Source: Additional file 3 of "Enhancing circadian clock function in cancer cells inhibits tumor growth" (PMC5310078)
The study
The authors use mouse B16 melanoma cells, in culture and as tumors in mice, and human HCT-116 colon carcinoma cells to ask what role the circadian clock inside tumor cells plays in the cell cycle, proliferation and tumor growth. They compare cells with and without treatments that act on the clock, such as dexamethasone, a glucocorticoid receptor agonist.

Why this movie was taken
It is part of the basic description of the clock in cultured B16 cells, adding single-cell imaging to whole-culture recordings. The cells stably carry Per2-Luc, luciferase driven by the promoter of the clock gene Per2; brighter signal means more reporter activity. Single greyscale panel of bioluminescence (no fluorescent marker), recorded with a CCD camera on a microscope inside an incubator after dexamethasone treatment. One image every 30 min, each a 29 min exposure; the printed clock runs from 0 to 142 h. The cells can move. No scale bar is given.

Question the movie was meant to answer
How does Per2 reporter signal in individual B16 cells behave over time after dexamethasone, and how do the cells compare with one another?

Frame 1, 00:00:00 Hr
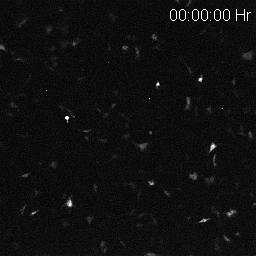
These B16 melanoma cells each carry their own potential circadian oscillator. In the mammalian clock, CLOCK and BMAL1 activate Per and Cry genes, and PER and CRY proteins build up, enter the nucleus and repress that activation until they are degraded, a loop of roughly 24 h. The Per2 promoter drives luciferase here, so light reports recent promoter activity, filtered by luciferase turnover and dependent on luciferin, ATP and oxygen. In other cells, dexamethasone activates the glucocorticoid receptor, which induces Per genes directly and pulls scattered clocks toward a common phase. The experiment asks whether individual melanoma cells then cycle, and whether they stay together.

At the start of recording, reporter output is already very uneven: a few cells glow intensely, many are barely above background, and others lie between. Spindle-shaped and triangular cells suggest attached, spread melanoma cells, while compact bright ones may be rounded or less spread. The isolated pinpoints are probably detector artefacts, not cells. The unevenness could reflect different clock phases, but also differences in reporter integration, cell size, metabolic state or response to dexamethasone. One 29 min exposure cannot separate these; each cell's later rise and fall can.

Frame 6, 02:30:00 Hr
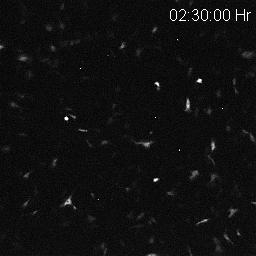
The melanoma cells are actively remodelling and crawling, while their Per2 reporter output changes by different amounts and in different directions. One of the brightest cells opens from a compact body into a three-pronged shape, and the cell near the centre of the field draws out a long process, both consistent with actin-driven protrusion and adhesion. Reporter light strengthens steadily in an upright spindle cell, yet falls in a bright triangular cell below it as that cell narrows. Dimming despite narrowing suggests a real loss of output, perhaps as luciferase decays faster than it is replaced.

Shape complicates other cases: spreading dilutes light over more area, and the cell that brightens while becoming compact may partly be concentrating it. Even so, gains outnumber losses across the field by more than two to one, and the summed light of all cells rises by roughly 15%. A modest common rise therefore runs beneath the individual differences. Direct induction of Per2 by dexamethasone or a rising clock phase could both produce it, and two and a half hours, about a tenth of a circadian cycle, cannot tell them apart.

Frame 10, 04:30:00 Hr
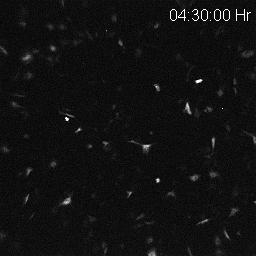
The melanoma cells keep changing shape faster than their Per2 reporter output shifts. Near the centre, one cell draws its long process thinner and further out while its body sends a broad fan the opposite way. That looks like a new lamellipodium pulling against an adhesion still anchoring the process, which may become a trailing tail. The three-pronged cell withdraws its lower side arm and gathers into a more two-ended form, as migrating cells do when they polarise.

Reporter output still rises in somewhat more cells than it falls, so the summed light creeps up by about another tenth, but single cells differ. A small, bright cell in the upper centre fades progressively without spreading much, so falling luciferase is more likely than dilution. The upright spindle cell stays bright as it broadens into a wedge, and its output is probably at least maintained. A few dim cells in the upper left brighten modestly, although rounding or focus could contribute. Dexamethasone may have pushed many clocks the same way while leaving amplitudes unequal, but two hours is too short to tell.

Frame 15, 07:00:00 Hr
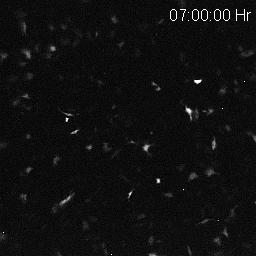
The melanoma cells still show individual rather than shared reporter trends. The wedge-shaped cell right of centre brightens steadily while extending a tail downward. Since its body does not simply round up, net luciferase output has probably risen, through stronger Per2 promoter activity or better reporter conditions. Two elongated cells at lower right fade instead, while the most intense cell in the upper right stays very bright. Seven hours in, this fits different phases, but equally different responses to dexamethasone; a full cycle is needed to tell.

The formerly three-pronged cell at lower left draws out into a long spindle, supporting the earlier reading of polarisation. The central cell collapses its fan into a star shape and its long process fades near the body, yet the body barely advances, so productive trailing-tail migration now looks less likely. A small upper-centre cell resolves into two linked lobes, perhaps dividing, perhaps only stretching.

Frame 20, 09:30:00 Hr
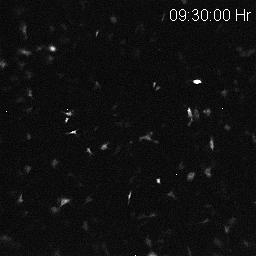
The melanoma cells' reporter trends still diverge. The wedge-shaped cell right of centre, which had been brightening, now dims and narrows while its tail bends and lengthens. Narrowing should concentrate light, so its luciferase output has probably passed a local maximum, though one turn is not a cycle. Meanwhile a compact cell in the upper left brightens without obvious shrinkage, and a diffuse cell left of centre brightens as it gathers, which may partly be concentration. The most intense cell, at upper right, saturates the detector at its core, yet its lit area and its total light still grow, so its output is rising by at least that much.

The central cell now does migrate: its body moves off its old process, flattening and dimming, and leaves only a faint spot behind. Much of that dimming could be dilution by spreading. The lower-left spindle shortens into a triangle beside a separate rounded, dim body, so it may have included two overlapping cells. The two upper-centre lobes stay close together as they rotate around each other, so it remains open whether they are daughters of one division or two neighbours.

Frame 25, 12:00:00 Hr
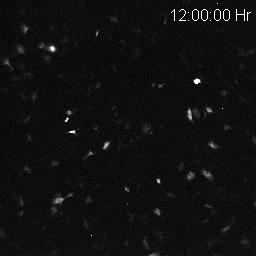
Twelve hours in, about half a circadian cycle, the melanoma cells' Per2 reporter output sits on a plateau. Summed over the field, light rose by roughly a third in the first six to seven hours and has since stayed nearly flat, because gains and losses balance. The oval cell left of centre keeps brightening while it lengthens, so concentration alone no longer explains its gain and net luciferase output has probably risen. The two upper-centre lobes instead fade strongly. A broad plateau made of opposite single-cell changes is what loosely aligned clocks would give, though a direct dexamethasone response could also contribute.

Migration continues through detachment at the rear. The central cell withdraws its arms and flattens into a dim patch, leaving a row of faint spots that fade, probably membrane fragments or retraction fibres. The lower-centre spindle likewise shortens as it moves, shedding a spot behind. A faint, stretched cell nearby gathers and looks brighter, plausibly by concentrating existing luciferase.

The two upper-centre lobes now move apart. They came from a single compact body that was round at about 4 h and split by 5:30 into two similar parts, so division is plausible, although two neighbouring cells that had been touching could look the same.

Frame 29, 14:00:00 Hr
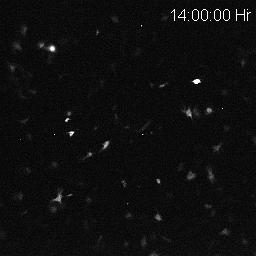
The melanoma cells' Per2 reporter output begins a broad fall: in these two hours many more cells lose light than gain it, and the summed light drops by about an eighth after its plateau. The central cell is a clear case. It had flattened into a dim patch and now draws into a thin oblique spindle, yet grows fainter. Narrowing should concentrate its light, so my earlier emphasis on dilution looks incomplete: luciferase output has probably fallen too, although a change in cell height or focus could contribute. A few cells resist. The rounded cell right of the wedge-shaped cell brightens while its lit area widens slightly, and the oval cell left of centre roughly holds its output as it grows a tail, its rise pausing. If PER/CRY repression is gaining in many clocks at once, it does not do so in all of them.

Motility runs much faster than any circadian change. A lower-centre cell stretches, shifts its body forward and reels in a thin tail within two hours, consistent with rear adhesions releasing under actomyosin contraction. Its smaller neighbour moves further from its shed spot while becoming dim and granular; flattening or early damage are both possible.

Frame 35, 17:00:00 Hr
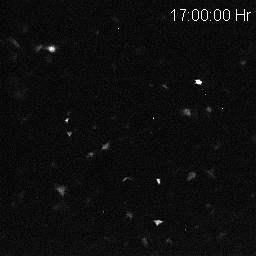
The melanoma cells deepen their shared fall in Per2 reporter output: about three cells lose light for each that gains, and the summed light drops by more than a third in three hours. The oval cell left of centre dims as it shortens, turning its earlier pause into a decline. The two small cells above it, the wedge-shaped cell and its rounded neighbour also fade, and the central spindle drops below detection. Because several do so without spreading, luciferase is probably decaying faster than it is replaced, as expected if Per2 promoter activity is low in many clocks at once. A waning direct dexamethasone response could look similar.

Two lower-centre cells brighten instead, one at nearly constant size and the other while extending into a three-pointed shape. Their rise argues against focus drift or luciferin loss as the sole cause, and shows that alignment is incomplete at best.

The granular cell gathers into a rod within an hour, then bends into an arc, so my suggestion of early damage now looks less likely.

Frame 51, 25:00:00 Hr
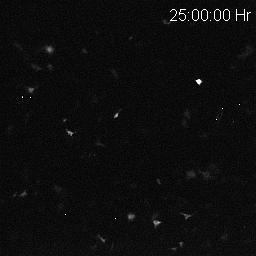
The melanoma cells carry the shared decline in Per2 reporter output to its low point, near 22–23 h, when their summed light is about a third of its early plateau, and some then begin to rise. The linked pair left of centre, the broad lower-left cell, the wedge-shaped cell and the bright upper-left cell all fade gradually, as expected if accumulated luciferase decays while the Per2 promoter is weakly active, probably under PER/CRY repression.

The lower of two small neighbours left of centre gives the clearest reversal, dimming until about 19:30 and brightening from about 22:30 while extending arms. A spindle near the centre emerges around 21:00 and strengthens, and cells at upper left and lower centre also brighten. These rises argue against luciferin depletion alone, and probably mark renewed CLOCK/BMAL1-driven activity.

Alignment remains loose: the upper neighbour fades as the lower one rises, and one lower-centre cell that brightened by 17:00 now drops sharply. The arc-shaped cell fades from view, so low output or damage both remain possible.

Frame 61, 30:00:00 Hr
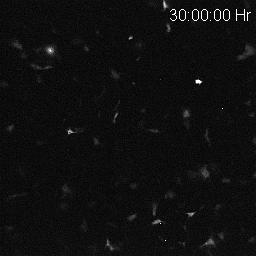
The melanoma cells now show a broad rise in Per2 reporter output, the clearest so far, with about three regions gaining light for each that loses it and the summed light up by more than half in these five hours. The bright upper-left cell reverses its earlier fade, and the large cell at the right edge strengthens with little displacement. Dim cells right of centre and across the lower field emerge from background, most clearly after about 27:30. So many gains across different shapes are hard to explain by compaction alone. Per2 promoters are probably being reactivated in many clocks as PER/CRY repression lifts, about a day into recording, which supports partial phase alignment.

Alignment remains loose. In the diffuse pair at lower right, one cell fades as its neighbour brightens, and the lower-left cell dims as it stretches into a thread. Such opposite changes make a uniform focus or luciferin effect insufficient. The central spindle also dims while lengthening, so dilution may contribute there. A second fall and rise are still needed to establish sustained rhythms.

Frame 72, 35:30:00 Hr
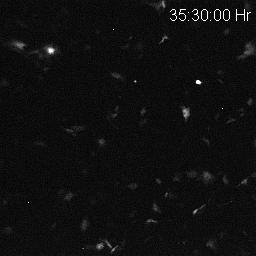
The melanoma cells' broad rise in Per2 reporter output now splits. The cell right of centre brightens steadily at nearly constant area, and the bright upper-left cell and its elongating neighbour also gain, consistent with luciferase production outpacing its loss. Other cells decline: the horizontal spindle near the centre fades away by about 34:30, the small rounded lower-centre cell is almost lost by 33:00, and the triangular lower-right cell dims after an early brightening.

The central spindle has now risen from about 21:00 and fallen again. It keeps fading as it shortens, so falling output probably matters more than the dilution I suggested earlier. This could be one circadian peak, with PER/CRY repression returning, but no second cycle has confirmed it. The cell left of centre fades as it spreads, so dilution may contribute there. Rises beside falls suggest that clock phases are spread over hours, although unequal luciferin use or cell health could also separate them.

Migration continues: an upright lower-centre cell reels in its upper process around 33:00, while its neighbour stretches into a tailed spindle.

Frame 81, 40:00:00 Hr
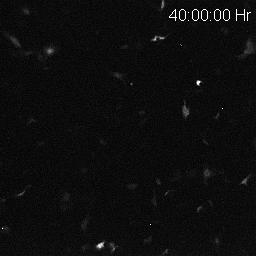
Many of the melanoma cells' Per2 reporter output now turns downward together, the broadest fall since the rise that began near 27:30. The bright upper-left cell dims steadily after about 36:00 without moving or spreading, so it has faded, risen and now fallen again. The cell left of centre and the diffuse lower-right group also sink toward background, and the cell right of centre slips more slowly after holding until about 37:00. Returning PER/CRY repression probably slows luciferase synthesis while existing activity decays. The upper-left cell's light halves in three to four hours, within the range measured in other cells, where luciferase activity had a half-life from about 2 h to 2 days depending on luciferin concentration (PMC5117186).

Opposing cells argue against luciferin loss or focus drift as the sole cause. A compact cell at the lower edge brightens markedly by 37:00 and stays bright, though it may also be compacting. An upper-centre cell strengthens while extending sideways, and a thin lower-left cell emerges around 38:00. These look like later phases, so synchrony remains partial.

The upper-left neighbour narrows as it turns yet dims, pointing to lost output rather than dilution. Elsewhere, a lower-centre cell thins into an arc and fades from view.

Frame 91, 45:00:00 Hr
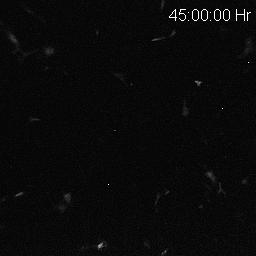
The fall in Per2 reporter output deepens in most melanoma cells and now reaches cells that had stayed bright. The tailed cell right of centre dims steadily while keeping its place and outline, so luciferase is probably decaying faster than it is replaced under renewed PER/CRY repression. The intense compact cell above it also fades as it opens into three short arms, with too little spreading for dilution to explain the whole loss. The late-rising cell at the lower edge now falls too, supporting a later peak rather than a different kind of response.

Many cells are low again roughly a day after the earlier low, as a circadian rhythm predicts, but falling luciferin or cell health could add to the decline. The paired cells at lower left brighten instead, partly while gathering. The diffuse lower-right cell roughly holds its output, looking brighter mainly because it elongates and concentrates its light. In the upper left, the elongated neighbour of the fading round cell stops dimming at about 43:00 and gains slightly. Phases therefore still differ.

The upper-centre cell thins into a rod with a hooked far end, which may be its advancing front or a second cell.

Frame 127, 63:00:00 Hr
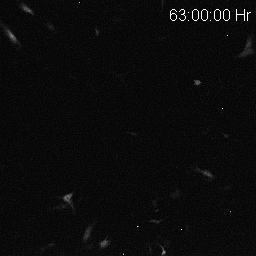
The melanoma cells' Per2 reporter output rises again, the first good evidence for a repeated cycle in single cells. In the upper left, the round cell that peaked near 34 h fades into background by about 54:00 and does not recover here. Its elongated neighbour, which also peaked near 35 h, does cycle: from a low at about 43 h it climbs to a peak near 56:00 almost in place and has dimmed by 62:00, so its peaks lie about 20 h apart. The compact three-armed cell brightens by 51:00, peaks near 54:00, then falls almost in place, which makes dilution unlikely. Renewed CLOCK/BMAL1 drive followed by PER/CRY repression probably explains both, and recovery argues against luciferin exhaustion as the main cause of the earlier low.

Phases and periods remain spread. The right-edge cell, bright near 35 h, reaches its low near 49–50 h and is still gaining at 63:00, so its cycle is longer. The lower-left cell also gains. A cell at the lower edge disappears by about 52:00 and reappears in the same place from about 57:00; it is probably the earlier late riser, still late. Not every cell recovers: the tailed cell right of centre fades from detection by about 51:00 and does not return, so weak rhythm, departure or death are all possible.

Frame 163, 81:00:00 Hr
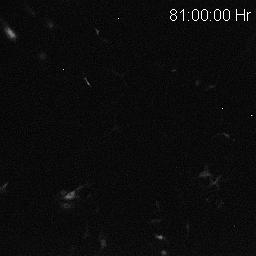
The melanoma cells' clocks continue, and the elongated upper-left cell gives strong evidence of a sustained rhythm. Its Per2 reporter output has only a shallow low, about 60–70% of its previous peak from roughly 61:00 to 70:00, then climbs to a new and higher peak near 77:00 and has eased by 81:00. With its earlier peaks near 35 h and 56 h, that makes three peaks about 20–21 h apart, long after any direct dexamethasone induction should have waned. It also broadens as it brightens, so concentration of luciferase does not explain the gain.

The population is less coordinated. The right-edge cell peaks near 65 h and falls, about 30 h after its previous peak. A round cell beside the elongated one emerges from about 66:00, peaks near 73:00 and fades almost in place; it may be the round cell lost there earlier. At the lower edge one cell falls after about 65:00 while a compact neighbour rises to a peak near 72–73 h. A thin cell further in brightens only from 78:00. These offsets fit clocks with different periods or phases, without clear re-alignment.

The compact three-armed cell keeps fading with no third rise yet, so damping, a longer period or declining health are possible. The lower-left cell climbs to a peak near 76:00 while extending a long process and has begun to dim, a rise too slow for one circadian cycle.

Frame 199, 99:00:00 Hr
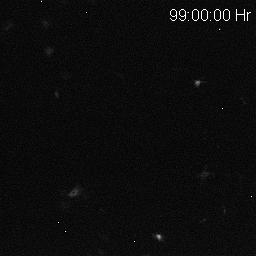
The melanoma cells' Per2 reporter rhythms are now clearly out of step, and fewer cells can be detected. The elongated upper-left cell falls from its third peak but also creeps to the field edge, so its loss by about 93:00 is partly departure. A faint glow appears beside that edge from about 97:00 and could be the same cell returning or a new one. Its round neighbour, never quite lost at its low near 83:00, brightens again to a peak near 91:00, about 18 h after its previous one, and fades by half by 99:00. A small faint cell above them, lit near 58 h and 81 h, brightens again at 99:00.

The compact lower-edge cell gives the cleanest cycle: nearly in place, it sinks almost to background around 89–90 h, returns by 93:00 and is bright by 96:00–99:00, roughly a day after its last peak. Compaction alone cannot explain that recovery, so CLOCK/BMAL1 drive has probably resumed. The compact upper-right cell stays faintly visible in place around 90:00 and strengthens from 93:00, so this is the three-armed cell's delayed return.

The lower-left cell withdraws its process and dims, confirming that its brightness was not permanent. Its dark centre is probably the nucleus, if luciferase is mainly cytoplasmic. Several faint cells never return, so damping, luciferin depletion, departure or death may add to the dimming.

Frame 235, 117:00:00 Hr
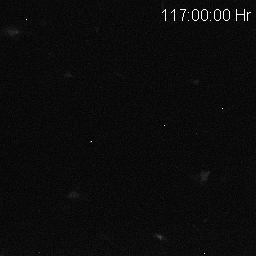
The melanoma cells still run through falls and rises in Per2 reporter output, but out of phase and at much lower intensity. The compact lower-edge cell stays bright to about 102:00, then fades nearly in place to a low around 111:00–114:00, completing the fall after its last peak. The compact upper-right cell stretches briefly, holds until about 105:00 and sinks almost to background by 117:00. Neither spreads enough for dilution to explain the loss, so luciferase is probably decaying under renewed PER/CRY repression. The round upper-left cell is lost by about 103:00.

Two cells do the opposite. A cell at lower right dims until about 105:00 and brightens through 117:00. The faint glow that appeared at the far upper-left edge near 97–99 h does strengthen: it moves in from the edge, spreads and brightens from about 104:00 to 110:00, dips, and is rising again at 117:00. If it is the elongated cell returned, its clock is still running, but the link across the field edge is not secure. These rises argue against complete luciferin exhaustion, though falling substrate or damped clocks could explain the weaker signals. The lower-left cell keeps its dark centre, probably its nucleus, as it slowly fades.

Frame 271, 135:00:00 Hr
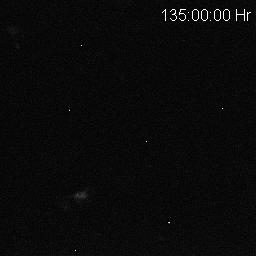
Individual melanoma cells still raise and lower Per2 reporter output more than five days into recording, but the detectable rhythms are weak and out of step. The far upper-left cell brightens steeply from about 116:00 to a peak near 121–122 h and sinks almost to background by 135:00 while barely moving, a pulse lasting most of a day. A faint cell further in peaks at a similar time, then is lost by about 129:00. The small cell above them, lit near 58, 81 and 101 h, brightens weakly again near 124 h, so it keeps roughly circadian spacing as its peaks shrink. The lower-right cell fades from about 120:00 onward, ending its recent rise, probably as PER/CRY repression returns and luciferase decays.

The lower-left cell reverses the slow fade I described: it brightens by 126:00 as it lengthens around its dark centre, and stays bright to 135:00. Narrowing may contribute, but the lasting gain as others fade suggests renewed CLOCK/BMAL1 drive and argues against luciferin exhaustion alone.

The lower-edge cell rises gently to a peak near 119–121 h, about 20 h after its last, then loses more than half its light within two hours. That drop is faster than luciferase activity decays in other cells (half-life about 2 h or more, PMC5117186), so a change of shape, focus or cell state probably adds to it. With so few cells detectable, damping, substrate decline and cell loss cannot be separated.

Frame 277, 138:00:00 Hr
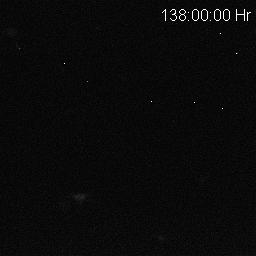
The last clearly detectable melanoma cell, at lower left, now turns downward: its Per2 reporter output eases gradually over these three hours, almost in place. Its short upper process shrinks back while the body does not spread, so dilution is an unlikely explanation. Luciferase is probably decaying faster than it is replaced, as expected if PER/CRY repression is returning after the rise by 126:00. Three hours of decline cannot establish a circadian trough, however, and falling luciferin or declining health would look similar. The dark gap in its middle, probably the nucleus, becomes harder to make out as the signal weakens.

A small cell near the lower edge becomes faintly visible from about 135:30 and persists, but it stays too close to background to call a new rise, and its link to earlier cells there is uncertain. The far upper-left cell stays near background with no renewed climb. With so little light left, the clocks may be running undetected rather than stopped.

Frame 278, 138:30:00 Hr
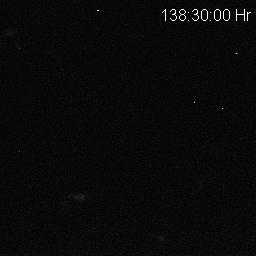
The melanoma cells show no clear change in Per2 reporter output over this half hour, only about 2% of a circadian cycle. Luciferase already in the cells would also smooth out any quick change in promoter activity. The lower-left cell keeps its place and elongated outline, and any further dimming is too small to separate from frame-to-frame noise, so its recent decline is neither confirmed nor reversed.

The small lower-edge cell and the far upper-left cell also persist in place as faint patches just above background. Their light means that some living cells still have luciferase, luciferin and ATP, so the reporter reaction has not stopped completely. It cannot show whether their clocks are still cycling, because weak promoter activity, a damped rhythm and falling substrate would all look alike at this level. The pinpoints that come and go in the upper right are detector events, not cells switching on or off.

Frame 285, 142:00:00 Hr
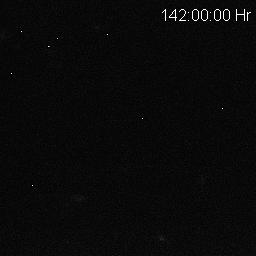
The last detectable melanoma cells are still alive, motile and out of step. The lower-left cell dims further without spreading, extending the decline seen at 138:00, so net luciferase loss is more likely than dilution, probably under returning PER/CRY repression. Meanwhile, a thin cell at lower right emerges from about 139:30 and stays faintly visible, and a small upper-left spot, perhaps another cell, also persists. The lower-edge cell, almost lost near 134 h, is a little brighter at 139–142 h in the same place, about 20 h after its last peak. These could be late Per2 rises, but at this intensity gathering or a change of focus could produce them too.

The far upper-left cell, which I described as staying in place, now crawls to the field edge as the faint patch behind it, perhaps its tail, disappears. Its shrinking signal therefore partly reflects departure.

Overall, some cells showed repeated, roughly circadian cycles after dexamethasone, with loose early alignment and later phase dispersal. Damping, luciferin decline and cell loss remain inseparable in the final dimming.

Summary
Each B16 melanoma cell can carry its own clock: CLOCK/BMAL1 activates Per and Cry, and PER/CRY proteins later repress them. Per2-driven luciferase reports this loop, smoothed by enzyme turnover. Reporter output was uneven at 0 h. Summed over all cells it rose by about a third to a plateau at 6–12 h, fell about threefold to a low near 22–23 h, rose to a second crest near 34 h and fell to a deeper low near 48–49 h. Single cells always ran against these trends. A third, weak rise was broad and split (about 64 and 76 h). Two upper-left cells must be kept apart: a round one peaked near 14 and 34 h and then vanished, while its elongated neighbour peaked near 35, 56 and 77 h. Later, cells rose and fell out of step: a compact lower-edge cell peaked near 73, 100 and 119–121 h, and a far upper-left cell near 121–122 h. Throughout, cells crawled, stretched and retracted processes within hours, much faster than the reporter cycles. Detectable cells became few by 99 h and barely visible by 142 h. Damped clocks, luciferin decline, departure and death could all contribute.

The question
Mostly answered for the cells that can be followed. Some individual cells show repeated, roughly circadian Per2 reporter cycles after dexamethasone. The elongated upper-left cell has three peaks about 20–21 h apart (63:00 and 81:00 notes). The compact lower-edge cell has three, 20–27 h apart and nearly in place (81:00, 99:00 and 135:00). A faint small cell above them brightens near 58, 81, 101 and 124 h. Cells differ strongly in brightness, timing and period: the right-edge cell's two peaks are about 30 h apart. Early on they are loosely aligned, enough for the summed light to show two lows about 26 h apart; later, phases spread (81:00–135:00). The movie does not establish how many cells cycle, their exact periods, or that dexamethasone caused the alignment, because it has no untreated comparison, many cells cannot be tracked, and late signals approach background. In the same paper's tumour-slice movie, with a Bmal1 reporter, light stayed low without a clear rhythm before dexamethasone and rose in waves about 17, 34 and 58 h after it, which fits such a role but is a different reporter and setting.

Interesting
1. The lower-left cell has a dark centre from about 54 h, reappearing in many later frames. Luciferase may be excluded from its nucleus, but a gap between cells or thin cytoplasm is possible. Moderate confidence; a nuclear dye and luciferase immunostaining would test it.

2. Only one plausible division was seen, when a compact upper-centre cell split into two similar parts at about 5 h, and detectable cells became fewer, although cultured B16 cells normally proliferate quickly. Growth may have slowed, perhaps through dexamethasone, culture conditions or the clock, but dim daughters could be missed. Low confidence; add a nuclear or FUCCI cell-cycle reporter and vehicle controls, and count cells.

3. Several long-followed bright cells stayed nearly in place, while many dimmer cells crawled and changed shape. Motility and reporter output could be linked, through adhesion, cell state or the clock, but stationary cells are easier to follow and compact cells concentrate light. Low confidence; track every cell with a constitutive fluorescent marker, normalise luciferase to it, and repeat in Bmal1-depleted cells.

